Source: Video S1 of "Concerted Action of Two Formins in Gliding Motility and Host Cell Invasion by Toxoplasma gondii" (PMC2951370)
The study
The authors ask what two formins, TgFRM1 and TgFRM2, proteins that can start actin filaments, do in this parasite. They express mutated FH2 domains fused to a destabilization domain (DD), so that the mutant protein is stabilized only when the ligand Shld-1 is added, and test parasite behaviour with and without Shld-1.

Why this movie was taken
It is the no-Shld-1 control for the line carrying DD-F2-R/A, a TgFRM2 FH2 domain with an arginine-to-alanine mutation. Freshly released tachyzoites in Ringer medium were placed on poly-L-lysine-coated glass at 37°C and filmed in bright field, 60× objective; no fluorescent marker. Single panel. Methods: 1.47 frames per second for 1 min 8 s, 0.26 µm per pixel; the 19.2-pixel bar is therefore about 5 µm. The printed clock runs 0 to 13 sec; the caption says 5X speed, so the clock probably shows playback time (13 sec being about 68 s real time), but this is not stated.

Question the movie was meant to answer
Does a parasite of this line move on the glass without Shld-1, and if so, along what path and for how long?

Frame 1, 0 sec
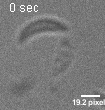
The parasite is a single *Toxoplasma* tachyzoite, a cell that crosses surfaces by gliding, without cilia or crawling protrusions. In the established model, micronemes at the apical end secrete adhesins that grip the substrate. Myosin A, anchored to the inner membrane complex just beneath the plasma membrane, drives short actin filaments coupled to those adhesins rearward, so the cell moves forward. Because *Toxoplasma* actin is mostly unpolymerized, filament starters such as formins are likely to matter. The R/A mutation in the FH2 domain is presumably meant to spoil actin handling and interfere with the native formin. Without Shld-1, the DD fusion should be degraded, so this control asks whether the parasite glides normally when little mutant protein is present.

The tachyzoite now lies on its side with its crescent profile in focus, consistent with contact with the glass. Its smooth, tapered outline indicates an intact pellicle; in this species, subpellicular microtubules and the inner membrane complex hold that curve. By the printed bar it spans about 13 µm, roughly twice the usual length, so absolute distances need caution. One end looks more pointed, possibly the apical one, but only movement can test that. A single frame cannot show whether it is gliding; a curved body would favour a circular path if it does.

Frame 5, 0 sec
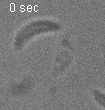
The tachyzoite is gliding, so the motor works in this line without Shld-1. The whole crescent slides lengthwise along its own curve: its leading end advances, the opposite end follows by a similar amount, and its long axis turns by roughly ten degrees counterclockwise. Neighbouring features stay nearly in place, so stage drift or flow is unlikely. The cell keeps its shape, as expected if myosin A and actin are pulling substrate-bound adhesins backward beneath a stiff pellicle.

Because tachyzoites glide apical end first, the leading end is probably apical and the end I tentatively called apical is probably posterior; the two ends taper so alike that shape alone cannot tell them apart. In other work, circular gliding of this species is counterclockwise [PMC3906025], which fits this beginning, but the arc is still too short to exclude a brief twist. By the printed bar the cell advances about 2 µm; if the clock is playback time, that is roughly 0.7 µm/s, and less if the bar overstates size.

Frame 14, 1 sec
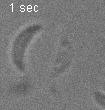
The tachyzoite keeps gliding in a counterclockwise arc, so its first movement was the start of sustained travel rather than a brief twist. The same end leads throughout, strengthening its identification as apical. The cell advances nearly half its own length and its long axis turns by about 40°. It creeps slowly for most of this stretch and then roughly triples its pace at the end, both ends together, without stalling or reversing. The trailing end follows forward as the cell moves, so this is not pivoting about a stuck tail.

The crescent keeps its length and stays in focus with its concave side facing inward. This fits circular gliding, in which the parasite lies on its side [PMC3906025], without the roll of a helical glide or the upright stance of twirling. The late quickening suggests that actomyosin pull rises or adhesive drag falls over the whole cell, while the curved cytoskeleton may set the turning direction. If the clock is playback time, mean speed is roughly 1 µm/s by the printed bar, or less if it overstates size. Less than a quarter-circle is complete.

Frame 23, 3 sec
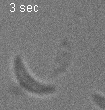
The tachyzoite continues its counterclockwise circular glide at an uneven pace. It advances nearly a body length and turns about 70°, bringing the total to roughly a third of a circle. The quickening of the last stretch carries on briefly; then both ends slow together to half that pace or less, and finally the whole cell surges, with more than half of the turn coming late.

Pull and attachment probably fluctuate: actomyosin force may build against adhesins that still grip, then move the cell faster as they release. The apical tip looks darker as it slides across the edge of a blurred, out-of-focus object, but the object's own shade accounts for this, so it does not show the tip bending. The object is also a doubtful obstacle: the cell slows before its tip reaches it and surges while still overlapping it. The rear now lies where the front body lay earlier, so the parasite follows its own curved track rather than swinging on a fixed point. With Shld-1 absent, the motor still sustains and recovers speed.

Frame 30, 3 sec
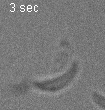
The tachyzoite keeps gliding apical end first without pausing, turning counterclockwise by about another 70° and bringing its total turn to roughly half a circle. Both ends advance about two-thirds of a body length, so the motor is probably renewing its grip at the front about as fast as it releases at the rear. The pace eases from the end of the last surge and rises again late, with no stall. The rear darkens as it crosses the same blurred object that shaded the front earlier, so this is overlap rather than a change in the cell, and the parasite slides across without being held.

The path curves as a circle only slightly wider than the cell is long, and about as tightly as the body itself is bent, so the body's own bend probably sets the turn. A neighbouring cell, partly in view, stays still, which again argues against drift. If the clock is playback time, speed is nearly 2 µm/s by the printed bar, or about 1 µm/s if the cell is really normal length.

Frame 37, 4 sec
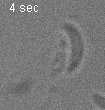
The tachyzoite maintains its counterclockwise circular glide, so without Shld-1 the motor is delivering repeated rounds of grip, pull and release rather than one short burst. It turns about another 70° and advances about four-fifths of its length, bringing the total to nearly three-quarters of a circle. Both ends gain pace together, unevenly, and the cell moves fastest at the end, at about twice its starting pace. The rear does not lag, so adhesins there are probably being released soon enough to keep up with traction ahead.

The concave side still faces inward and the crescent stays about as long, consistent with a stiff pellicle guiding the turn. The parasite slides along the edge of a faint, motionless, crescent-shaped body inside its loop. That body is nearly as long as the tachyzoite and could be a dead or flattened parasite, though bright field cannot identify it. Overlap with it alters how the front and concave edge look, so this stretch gives no sure sign of bending or rolling. If the clock is playback time, speed is a little over 2 µm/s by the printed bar, or just over 1 µm/s if the cell is normal length.

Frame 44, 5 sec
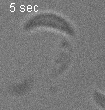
The tachyzoite keeps circling counterclockwise and has now nearly completed a full loop, so without Shld-1 its motor sustains travel over several body lengths in one direction. It advances most of a body length and its long axis turns by roughly 75°. Its rear comes to lie where its front part had been, so the cell still follows its own curved track.

The pace is uneven again: the cell glides fast at first, then slows to about half, and the whole cell stops almost completely for one brief step before both ends move again. Because front and rear stop together, a dip in motor pull or a rise in grip over the whole cell is more likely than a held tail; bright field cannot distinguish these, and so short a stop could also come from uneven frame timing. Either way, gliding resumes without reversal or detachment. The crescent keeps its length and stays on its side, so the slowing is not a switch to upright twirling or helical rolling.

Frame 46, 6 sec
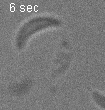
The tachyzoite finishes its first loop: it turns counterclockwise by about another 40°, which brings the running total to just over a full circle. Without Shld-1, then, the motor has carried this parasite through an entire circular glide, apical end first, with no reversal or loss of contact.

The cell advances about two-fifths of its length, at a moderate pace at first and then about two and a half times faster, with most of the turn in the fast phase. If the clock is playback time, mean speed is about 3.5 µm/s by the printed bar, or half that at normal cell length, the fastest stretch so far. It has therefore recovered from the near-stop in the last interval. Both ends surge together and the crescent neither stretches nor straightens, so the stiff pellicle seems to carry force along the whole body. Probably drag from engaged adhesins, or a dip in actomyosin pull, slows the cell as a unit until grip is released or force rises. Repeated slowing and surging suggests this fluctuation is part of its gliding rather than a sign of failure.

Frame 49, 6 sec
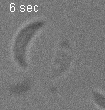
The tachyzoite begins a second loop without a break, so completing one circle does not end its gliding, and without Shld-1 the motor keeps finding new grip. The same apical end leads, and the long axis turns counterclockwise by another 35° or so while the cell advances nearly two-fifths of its length.

The surge from the last interval carries over and then eases: the first part of the move is fastest, and the pace settles to about two-thirds of that with no stall. Both ends slow together and the crescent keeps its length and bend, so the change probably comes from net force over the whole cell, either less actomyosin pull or more adhesive drag, rather than from a stuck tail. Bright field cannot separate these. If the clock is playback time, mean speed is a little over 2 µm/s by the printed bar, or just over 1 µm/s at normal cell length, so the motor shows no sign of tiring.

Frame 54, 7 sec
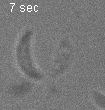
The tachyzoite carries its second loop on but more slowly, so its motor is still working against a variable load, or its pull has dipped, rather than driving at a fixed speed. It turns counterclockwise by about another 35° and advances a little over a third of its length, but takes longer to do so than for the similar stretch before. If the clock is playback time, mean speed is about 1.4 µm/s by the printed bar, or roughly half that at normal cell length.

After a brief rise both ends slow together by about a third and stay slow, without pausing or reversing. The length of the crescent holds, again suggesting that the pellicle transmits the change in force along the whole cell. The parasite now runs inside its first track and clear of the blurred object that it overlapped on the first lap, yet it slows anyway. This makes contact with that object an unlikely cause and leaves actomyosin pull or adhesive drag. The dip is within the fluctuations already seen.

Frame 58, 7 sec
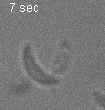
The tachyzoite quickens and then eases again as it glides on around its second loop, so its pull and grip keep trading places without a stop. Its long axis turns counterclockwise by a little over 25° and the cell advances about a third of its length, putting it nearly a third of the way round the second lap. Both ends rise in pace together, then fall by about half by the end. If the clock is playback time, mean speed is about 1.6 µm/s by the printed bar, or roughly 0.8 µm/s at normal cell length: only a partial, brief recovery.

The body passes clear of the blurred object, which therefore cannot explain this easing by contact. Variation in motor pull, or in how quickly adhesins bind and release, remains a likelier cause. The length of the crescent persists, but the cell does not retrace its first curve: here its track lies about a fifth of a body length inside it. The bend of the body may set how the cell turns, but something else, perhaps uneven grip, lets the loop shift.

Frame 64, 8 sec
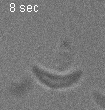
The tachyzoite nearly pauses and then regains speed on its second loop, so the balance shifts back toward pull, through stronger actomyosin force, quicker release of adhesins, or both. Its long axis turns counterclockwise by another 40-45° as the cell advances about half its length, taking it roughly two-fifths of the way round this lap. From the slow first step the pace rises unevenly to about four times as fast. If the clock is playback time, mean speed is about 1.6 µm/s by the printed bar, and nearly 2.5 µm/s at the end, or about half these values at normal cell length.

Both ends speed up together and the length of the crescent holds, so force still seems to act on the cell as a unit. On the first lap the parasite was already surging over this part of the turn and had slowed earlier, so the two laps do not slow at the same place. The tracks are a little apart, but this favours fluctuation within the parasite over one sticky patch of glass.

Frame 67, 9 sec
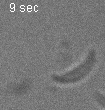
The tachyzoite now glides at one of its fastest mean speeds so far, just below the surge that closed its first loop, and then begins to ease, so the regained balance of pull over grip was a surge rather than a new steady state. Its long axis turns counterclockwise by about 40° and the cell advances almost half its length, bringing it just over halfway round the second loop. The first step is fastest, and the pace then falls by about a quarter to a third without a stall. If the clock is playback time, mean speed is about 3 µm/s by the printed bar, or roughly 1.5 µm/s at normal cell length. The second value sits among tachyzoite gliding speeds reported elsewhere, about 1-2 µm/s [PMC3188518, PMC3323635], so the bar probably does overstate size.

Both ends slow and the crescent keeps its length, which again points to a change in net force on the whole cell, with less actomyosin pull or more adhesive drag as possible causes. Reaching this speed so late in the run argues against the motor tiring without Shld-1.

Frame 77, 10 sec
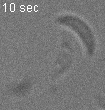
The tachyzoite slows further and then accelerates in an uneven climb, so pull again outruns grip and the motor renews itself well into the second loop. Its long axis turns counterclockwise by about 100° as the cell advances roughly a body length, taking it past three-quarters of this lap. From its slowest step, about a third of the earlier pace, it speeds up roughly fourfold, with one brief dip on the way and a slight easing at the end. If the clock is playback time, mean speed is about 2 µm/s by the printed bar, or about 1 µm/s at normal cell length.

Both ends gain speed together and the length of the crescent holds, so the stiff pellicle still carries the force as a unit. Mounting actomyosin pull or progressive release of adhesins could each produce the climb; bright field cannot tell these apart. On the first lap the cell passed this part of the turn without such a slowdown, which favours fluctuation within the parasite's own motor and adhesion cycle over a fixed sticky patch. The neighbouring cell, still until now, slips largely out of view while fixed marks stay put, so it moves by itself.

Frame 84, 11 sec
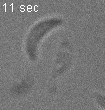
The tachyzoite completes just over two full turns, so without Shld-1 its motor sustains circular gliding over many body lengths, still apical end first and counterclockwise. Its long axis turns by nearly 100° as the cell advances about a body length. The earlier acceleration does not carry straight through: the cell starts at a good pace, speeds up by about half midway, then drops to about half of that peak without stopping. If the clock is playback time, mean speed is a little under 3 µm/s by the printed bar, or roughly 1.4 µm/s at normal cell length.

The crescent keeps its length through both the surge and the slowing, and its ends change pace nearly together, again fitting whole-cell swings in actomyosin pull or adhesive drag. The cell does not return to its earlier track: on this side the new arc lies nearly a quarter of a body length inside the last one. The bend of the body probably keeps the turn tight, but the loop is not fixed to one place on the glass. The neighbouring cell moves back into view while fixed marks stay put, so it is shifting by itself.

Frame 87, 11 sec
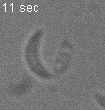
The tachyzoite continues into its third loop without stopping, so the slowdown that ended the second lap was another passing dip, and the motor still works late in this run without Shld-1. The apical end leads as the long axis turns counterclockwise by almost 50° and the cell advances about half its length. The move starts fast and eases steadily, by about a fifth. If the clock is playback time, mean speed is about 3 µm/s by the printed bar, or roughly 1.5 µm/s at normal cell length, second only to the surge that closed the first loop.

Front and rear slow together, so net pull on the whole cell probably fell slightly, with no sign of a stuck tail. The crescent now bends more tightly than before, most clearly in its front part, while keeping its length. Slight flexing or roll of the body could do this; bright field cannot separate them. The neighbouring cell shows a little more of itself at the edge of view and has been moving by itself, so the fixed blurred object nearby is the better evidence against drift.

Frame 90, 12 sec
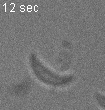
The tachyzoite keeps up the fast pace of its third loop, so even near the end of this run without Shld-1 the motor can still restore force after a brief easing. The apical end leads as the long axis turns counterclockwise by almost another 50° and the cell advances about half its length, putting it more than a third of the way round the lap. It moves more slowly at first, speeds up by about half midway, then eases without stalling. If the clock is playback time, mean speed remains about 3 µm/s by the printed bar, or roughly 1.5 µm/s at normal cell length.

Both ends follow the same changes of pace and stay the same distance apart, again favouring shifts in whole-cell pull or drag over a held tail. The body stays more tightly bent than in most of the film, though the extra bend near the front evens out. The apical end slides past the tip of the faint crescent-shaped body inside the loop and is not slowed by it. The neighbouring cell barely shifts now.

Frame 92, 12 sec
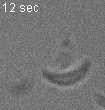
The tachyzoite surges again on its third loop, so without Shld-1 its motor reaches its highest mean speed so far near the end of the run. The apical end still leads as the long axis turns counterclockwise by about 45° and the cell advances about half its length, in less time than the last similar stretch. The second part is faster by more than half. If the clock is playback time, mean speed is roughly 4.5 µm/s by the printed bar, or about 2.3 µm/s at normal cell length. Either stronger actomyosin pull or faster adhesin release could produce this rise; bright field cannot separate them.

The body keeps the tighter bend it took on earlier in this lap, now spread evenly along its length. That suggests slight flexing or roll within a mostly stiff pellicle, lasting through this turn. Both ends quicken together, so the rear shows no sign of being held.

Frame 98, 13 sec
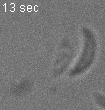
The tachyzoite is still gliding as the clock reaches its last second, so without Shld-1 this parasite keeps its motor working late into the film, having made more than two and a half counterclockwise turns. The surge does not last: after one fast step both ends drop to about half that pace, slow to a near-stop for one step, then return to the fast pace without reversal. Over the interval the axis turns about 60° and the cell advances nearly two-thirds of its length. If the clock is playback time, mean speed is about 2.1 µm/s by the printed bar, or half that at normal cell length.

The length holds, the bend relaxes back to about its usual value and the rear keeps following, so a passing dip in actomyosin pull or rise in adhesive drag is likely. A faint streak just inside the track behind the rear is the edge of the motionless crescent-shaped body that the parasite has been circling, not material it has just shed.

This one control cell shows that gliding remains possible in this line; the mutant's effect needs the Shld-1 comparison.

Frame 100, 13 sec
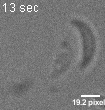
The tachyzoite is still gliding when the film ends, so what it shows without Shld-1 is a motor that lasts at least the whole recording; when or whether it stops is not seen. Its long axis turns counterclockwise by another 30° or so as the cell advances nearly a third of its length, apical end first. Both ends take two similar steps, so actomyosin pull and adhesin release are fairly balanced after the recent dip. If the clock is playback time, mean speed is about 2.5 µm/s by the printed bar, or roughly 1.3 µm/s at normal cell length.

The faint crescent-shaped body inside the track stays behind as the rear moves away, so it is not attached to the cell.

In all, the parasite circles about two and three-quarter times and travels some ten body lengths, its pace fluctuating without reversal. The mutant fusion's effect still needs the Shld-1 comparison.

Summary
A *Toxoplasma* tachyzoite glides without visible protrusions. In the established model, apical adhesins grip the substrate and myosin A beneath the pellicle pulls actin-coupled adhesins rearward. This parasite slid along its own curve, with the same end leading, presumably the apical end. Its crescent lay on its side and curved inward about as tightly as its path, so the stiff, bent body probably helped set the turn.

It glided counterclockwise from the start, completed one loop by about 6 sec on the clock and a second by about 11 sec, and had made about two and three-quarter loops when the film ended. It never reversed, but it slowed and recovered repeatedly, for example at 2, 5, 7-8, 9 and 13 sec. Both ends changed pace together, which suggests shifts in motor pull or adhesive drag across the whole cell. The first two laps did not slow at the same places, so a fixed sticky patch is unlikely. Stops and jumps lasting a single frame could partly reflect uneven frame timing.

The loops do not overlap exactly: the path shifted sideways while fixed marks stayed put.

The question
Yes: without Shld-1 this parasite moves, in a counterclockwise circular glide on a shifting loop. It keeps gliding for the whole film: 13 sec on the clock, or about 68 s if the clock shows playback time, over some ten body lengths. The frames at 0, 4, 7, 11 and 13 sec show it on successive sides of the loop.

The movie answers clearly for path and persistence of this cell. Total gliding time is only a minimum, because it was still moving at the end. Speed is uncertain because the clock is not defined and the bar makes the cell unusually long: about 2 µm/s on average by the bar, or about 1 µm/s at normal cell length. The second value is closer to published circular gliding, about 1.1-1.35 µm/s [PMC3188518]. One control cell cannot show how common this is or what the mutant FH2 domain does. In later work, parasites lacking FRM2 and FRM3 glided normally while loss of FRM1 abolished gliding [PMC6372287], so an effect of the mutant domain would not by itself prove that native FRM2 drives gliding.

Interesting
Loop time shortens: about 6 sec on the clock, then about 5, and the last partial loop runs at a rate of about 3.5 sec per loop. The motor might be gaining force, or adhesion loosening. I am fairly sure of the trend in this cell, not of its generality. Track many cells for longer, and vary calcium signalling or substrate coating.

The centre of the loop shifts sideways by roughly a quarter of a body length between the first and third laps, and the body bends more tightly for a while at 11-12 sec. Changing body curvature, roll or uneven grip could steer it. The shift is fairly certain, its cause is not; the tighter bend is not matched by an equally tighter path. Fit curvature and path together, with traction imaging.

A faint crescent-shaped body, nearly as long as the tachyzoite, lies motionless inside the loop from 0 sec to the end. The streak seen late in the film is its edge, not fresh trail. It could be a dead or flattened parasite, and the gliding cell slides along it without being stopped. I am unsure what it is; staining the surface antigen SAG1 after filming would test for both a parasite remnant and a trail.

